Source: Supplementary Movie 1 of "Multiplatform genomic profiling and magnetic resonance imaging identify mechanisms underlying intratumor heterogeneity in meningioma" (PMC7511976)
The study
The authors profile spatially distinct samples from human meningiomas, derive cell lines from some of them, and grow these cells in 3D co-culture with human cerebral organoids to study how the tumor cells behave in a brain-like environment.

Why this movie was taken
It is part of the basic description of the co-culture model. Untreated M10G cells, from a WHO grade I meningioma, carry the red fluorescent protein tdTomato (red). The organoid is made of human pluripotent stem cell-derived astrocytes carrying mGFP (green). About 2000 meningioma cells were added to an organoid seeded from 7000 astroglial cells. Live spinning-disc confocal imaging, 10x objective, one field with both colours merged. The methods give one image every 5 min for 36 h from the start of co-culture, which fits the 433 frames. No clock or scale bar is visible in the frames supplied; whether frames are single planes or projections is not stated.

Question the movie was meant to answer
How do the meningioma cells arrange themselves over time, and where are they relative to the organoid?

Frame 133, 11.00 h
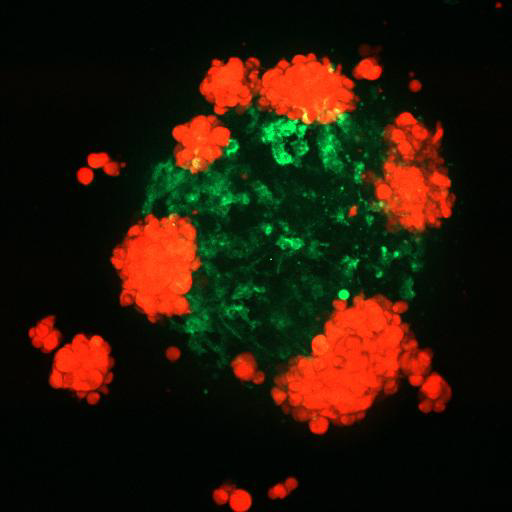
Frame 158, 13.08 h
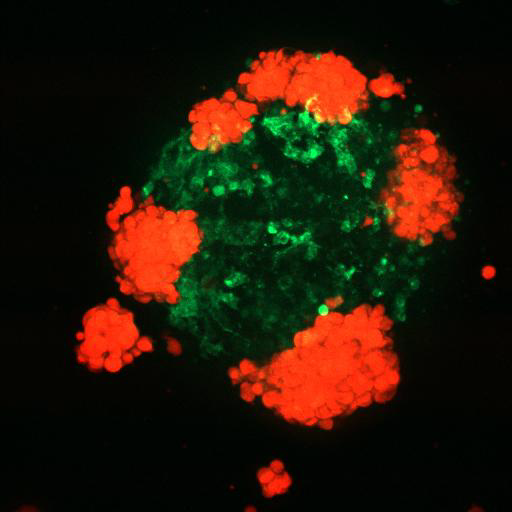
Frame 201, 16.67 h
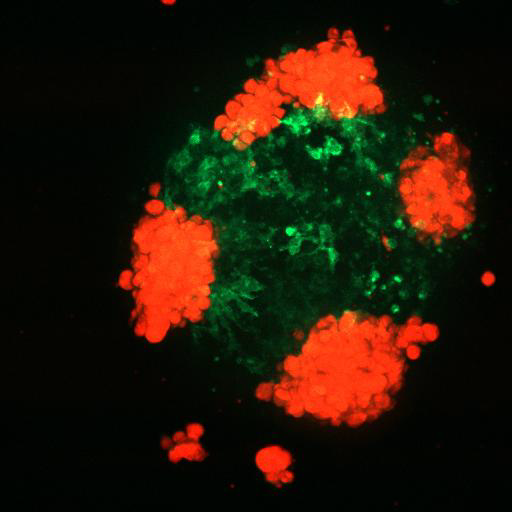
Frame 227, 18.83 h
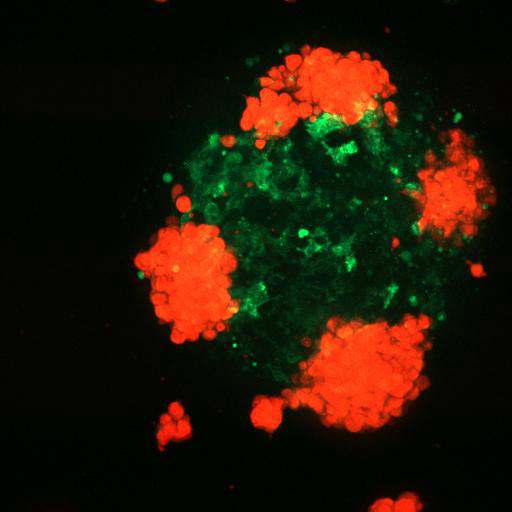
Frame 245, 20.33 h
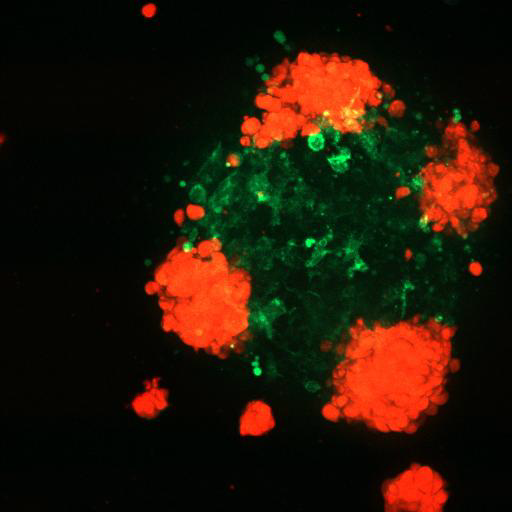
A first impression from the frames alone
Astrocyte processes fan out from a tumor contact and then gather into a tethered patch. The frames show mGFP processes radiating from the wedge at 14.33-16.67 h, then shortening to a bright compact patch by 18.50-18.83 h that stays beside the island afterwards. Radial alignment followed by gathering is what traction on an adherent substrate would produce, but astrocyte retraction or reactive reorganisation could also do it. The fan develops while the wedge is fusing with a large free aggregate, so the rounding of the fusing mass may load the contact.

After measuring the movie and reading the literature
Tumor clump advances over a brief astrocyte fan
Beside one meningioma clump in one organoid, green astrocyte-like cells line up in a fan for about two and a half hours and then appear as a compact patch, mainly because the clump moves in over the fan's base and leaves two bright cells that were already there.

The decisive tests of cause cannot be made here: no contact was cut, no inhibitor was used, and no tumor-free organoid was filmed. What follows is one site in one organoid, with the tumor channel saturated.

The first reader saw green astroglial processes fan from the left tumor wedge and then gather into a patch, and suggested traction. The fan is real. Radial order in the sector facing the wedge is 0.15 or less up to frame 157, 0.3-0.6 from frame 173 to 201, and lost by 209. Its five-frame mean, 0.43, was reached by 1 of 2123 random sites away from the fan, although sites overlap, the window was preselected, and the score falls to 0.12 if the centre is moved 20 pixels down.

It is not a rule. Contacts in the M10G movie average zero radial order. Of five M10G fusions, only this one stands out; of seven M13C fusions, one scores as high, but shows strands and separate cells rather than a fan that collapses.

The gathering is mostly something else. The organoid drifts about 34 pixels, so raw motion misleads. With drift removed, the gap from tumor front to the far edge of the bright cells falls from 59 to 31 pixels; the front supplies 21.5 and the far edges 5-9. A second registration agrees. About 88-90% of the late patch lies where two bright cells already stood at frame 173, and 5% or less where the original base stood. The patch is no brighter, and visible green falls by about half as tumor covers more of the area. Fainter lower processes fade.

Against my reading, the far edges do move slightly toward the tumor, and the base patch may travel about 10 pixels relative to the organoid, though that track is poor. So some shortening or pulling is possible.

The timing fits fusion: the aggregate joins by frame 162 and the mass rounds from 187 to 123 pixels long by 222. I infer that this brought the front over the fan's base; whether cells were pushed aside or covered cannot be told. Since other fusions lack a fan, fusion alone does not explain the alignment, and a chance arrangement of existing processes is possible; some were visible earlier.

The paper reports only surface spheres, its stills skip this window, and its supplement has no organoid imaging in its legends. Tumor spheroids are known to deform surrounding collagen, and meningeal cells to elongate astrocytes. What remains new is a description of one event, of low interest. The useful next step is the same measurement on many fusing islands and tumor-free organoids, with separate channels and depth, followed by cutting the contact.

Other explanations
(1) Traction through adherent astroglia, 0.15: FOR transient alignment after fusion, small distal recoil; a small mass tied to a larger organoid would itself be reeled in. AGAINST: substrate hardly drawn toward the island; at most 1 of 5 M10G fusions has a fan. 
(2) Astrocyte-driven retraction or degeneration as main cause, 0.12; likely contributory for the lower processes, which fade, with round green bodies appearing from about f211. AGAINST: bright distal cells stay. 
(3) Focus, projection or out-of-plane rotation, 0.08: plane/projection unstated. AGAINST: bright features track continuously. 
(4) Chance arrangement of processes: cannot be dismissed for the fan's cause, since the site and frames were preselected and one distant random site scores as high. It is compatible with the main explanation, because the front would advance over any arrangement.

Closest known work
PMC7192581 (opened), nearest: tumor spheroids in collagen draw surrounding matrix inward, roughly radially. Same: deformation around a cohesive tumor mass. Differs: collagen, not living astroglia; there the substrate moves toward the spheroid, here mainly the tumor front moves. 
PMC12539185 (opened in passages): review of astrocyte-meningeal co-cultures with borders, TGF-beta1 clusters, astrocytes encircling patches and elongated astrocytes. Differs: meningeal cells generally, no transient fan at a fusing tumor mass in the passages read. 
PMC12410359 (abstract opening only, not opened): tumor spheres fused to cerebral organoids. 
PMC7511976 (opened): source. 
Left as new: only the description of one transient fan at one meningioma contact and its partial burial.

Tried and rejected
Raw tracks suggested about 30 px motion of everything: organoid drift. First phase-correlation script failed. Whole-island radial order was too coarse, 0.33 at f201. Brightening of the patch: not found. Radial astroglia as a general rule at contacts: not found in M10G; in M13C 8.8% of sectors exceed the random limit, a weak excess not tested for overlap. Fan after every fusion: not found. My earlier wording that other rounding masses 'show no fan' is narrowed to these counts. One long run returned nothing. The similarity registration gave 6-8% apparent expansion, so main numbers use a rigid fit; the random-site and footprint tests use the similarity fit.

